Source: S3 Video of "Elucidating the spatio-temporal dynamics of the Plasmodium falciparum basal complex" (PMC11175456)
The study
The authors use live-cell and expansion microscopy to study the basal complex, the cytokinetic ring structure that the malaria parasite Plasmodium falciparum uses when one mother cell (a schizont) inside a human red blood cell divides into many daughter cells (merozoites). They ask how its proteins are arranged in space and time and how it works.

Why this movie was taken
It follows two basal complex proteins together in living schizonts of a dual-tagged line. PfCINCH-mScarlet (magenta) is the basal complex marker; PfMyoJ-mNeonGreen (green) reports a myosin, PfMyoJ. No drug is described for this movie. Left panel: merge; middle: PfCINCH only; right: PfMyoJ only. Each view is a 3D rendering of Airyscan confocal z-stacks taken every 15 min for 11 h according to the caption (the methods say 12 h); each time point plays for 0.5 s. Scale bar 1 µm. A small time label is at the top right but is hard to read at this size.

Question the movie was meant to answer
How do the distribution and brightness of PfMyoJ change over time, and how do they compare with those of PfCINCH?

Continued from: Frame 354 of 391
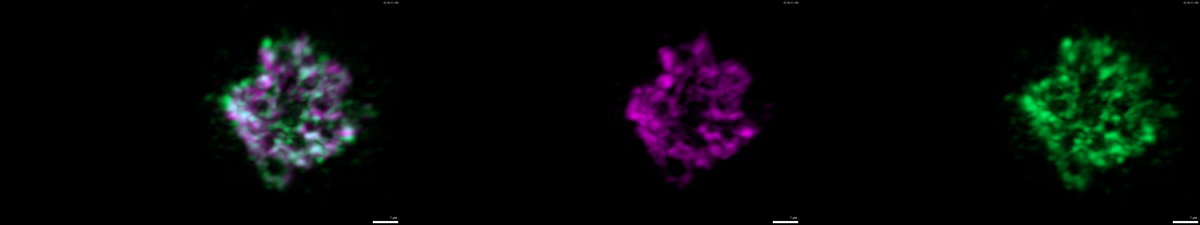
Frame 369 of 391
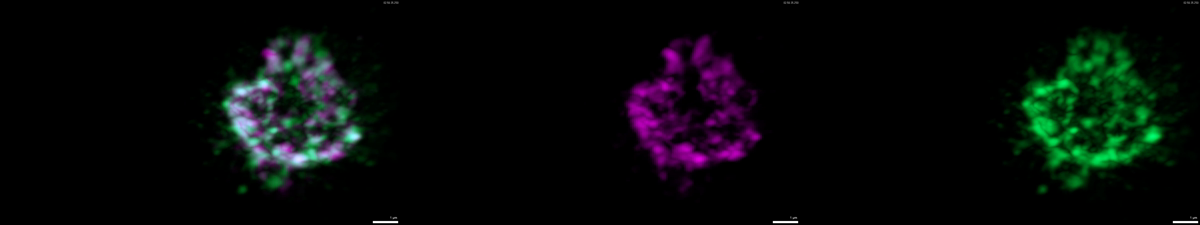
The daughters show their crown around a central space clearly again after one step of about 7 minutes, following a hold. PfCINCH is nearly absent from a central area more than 1 µm wide, bounded by a dense arc along one flank and the lower edge, and open toward two parallel PfCINCH bars at the top. Its return fits a lasting arrangement around shared residual cytoplasm, sometimes hidden by tilt or overlap.

PfMyoJ is strongest along the same arc and brighter on the rings than at the previous time point, so it remains associated with basal complexes through this reshuffle. Dimmer PfMyoJ grains persist in the central space, consistent with a residual or unbound pool, or background.

The jutting lower loop is gone, leaving a PfMyoJ patch with only faint PfCINCH. It could have closed, tilted or begun to lose PfCINCH, but one time point cannot say. Most remaining structures are short bars and small loops, with openings near 0.3 µm and few up to 0.6 µm, yet the cluster is no more compact, so constriction is likely but unproven and completed separation of daughters is not shown.

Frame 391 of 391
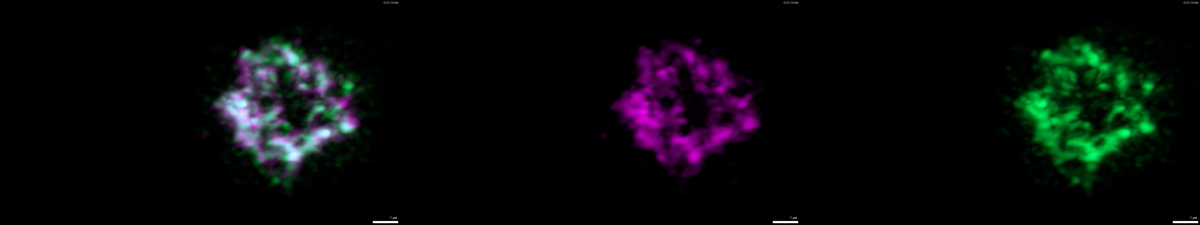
The schizont ends the movie with PfMyoJ and PfCINCH in their closest agreement so far, reached in one step of about 7 minutes after holding still. Both proteins follow the same nearly continuous crown, overlapping strongly along one flank and the lower edge. PfMyoJ off the rings is fainter than at any time in the last hour and a half, and its grains are sparser in the central space, about 1 µm wide and over 2 µm long, so more of the visible PfMyoJ is probably at basal complexes. A curved PfMyoJ streak with little PfCINCH still projects into that space, and isolated PfMyoJ spots lie on the rim, so matching is incomplete.

The crown's persistence supports daughters grouped around shared residual cytoplasm. The parallel top bars are gone, probably through repacking. One round opening beside the space, about 0.5 µm across, suggests that at least one ring remains open.

Across the movie, PfCINCH rings came first and PfMyoJ joined them unevenly later. Openings in the last five time points are mostly near 0.3 µm against about 0.5–0.6 µm earlier, consistent with narrowing. They are above the roughly 0.1 µm of fully contracted rings (PMC10317984), and neither completed constriction nor merozoite release is visible.

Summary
Within one schizont, many daughters form together, each carrying a basal complex at its growing edge. From other work, this ring widens to about 1 µm, then narrows to about 0.1 µm to separate the daughter (PMC10317984). The movie shows 27 time points. The clock in its frames advances about 7 minutes per time point, ending near 3 h, whereas the caption states 15 minutes and 11 h; times below follow the clock, and the order of events is unaffected.

PfCINCH rings are already assembled at the start, while PfMyoJ is weak and granular. During the first hour, the rings stay open, many 0.6–1 µm across, with only patchy PfMyoJ overlap. From about 1 h 10 min to 1 h 40 min, PfMyoJ increasingly follows PfCINCH-rich walls and outlines some rings. By about 1 h 50 min its total signal has peaked and it is bright at many of them. At about 2 h 35 min, the PfCINCH cluster becomes more compact within one step, falling from about 7 µm to under 6 µm, and most openings become smaller, near 0.3 µm, and stay so. At the end, both proteins share a crown around a central space. Some rings apparently remain open; neither completed constriction nor merozoite release is visible.

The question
The movie answers much of it. PfMyoJ changes from dim, dispersed grains without rings (frame 1) to patchy overlap (frame 87), partial ring outlines (frames 158–201), and bright, broad overlap with PfCINCH (frames 219–391). Its brightness where PfCINCH is strong rises about threefold; elsewhere it only about doubles. PfCINCH is strong and ring-shaped from the start, and its total signal declines gradually by about a third by frame 309. PfMyoJ then levels off rather than rising further, and both totals drop together by about a quarter when the cluster compacts (frame 324). PfMyoJ thus joins existing, open basal complexes and stays through the apparent narrowing, in agreement with fixed parasites, where it arrives when rings are widest (PMC10317984). Recruitment time at each ring, true protein amounts and any causal link to constriction are not answered: rings overlap and cannot be tracked, display scaling is unknown, and bleaching could dim PfCINCH. This is also one schizont.

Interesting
PfMyoJ loads unevenly. At frames 186–201, neighbouring rings carry different PfMyoJ-to-PfCINCH ratios. Daughters may mature at different times, although tilt and depth also matter. Confidence is moderate. Tracking single rings at shorter intervals and measuring both proteins in 3D would test this.

The late daughters surround a central space poor in PfCINCH (clear at frames 309–391, less distinct at 354). It may be shared residual cytoplasm that organises their packing. A schizont in the companion movie of PfSLACR (S4 Video) also closes into a compact crown, which argues against a chance view. Confidence is moderate for the arrangement, low for its identity. Membrane and hemozoin imaging, or expansion microscopy at this stage, could identify it.

PfCINCH dims while PfMyoJ brightens. Active removal of PfCINCH is unlikely to be the reason. In S4 Video, PfCINCH grows brighter within the contracting rings, and in the later-stage movie of this same line (S1 Video) PfMyoJ leaves the rings first while PfCINCH persists as compact dots. Bleaching is the simpler explanation, with low to moderate confidence. The same comparison places the end of this movie before PfMyoJ is shed. Whether PfMyoJ drives the narrowing is open: Toxoplasma needs MyoJ for the last step of constriction, yet loses little fitness without it and can divide without actin (PMC9360017). Depleting PfMyoJ and asking whether rings still narrow on time would test this.

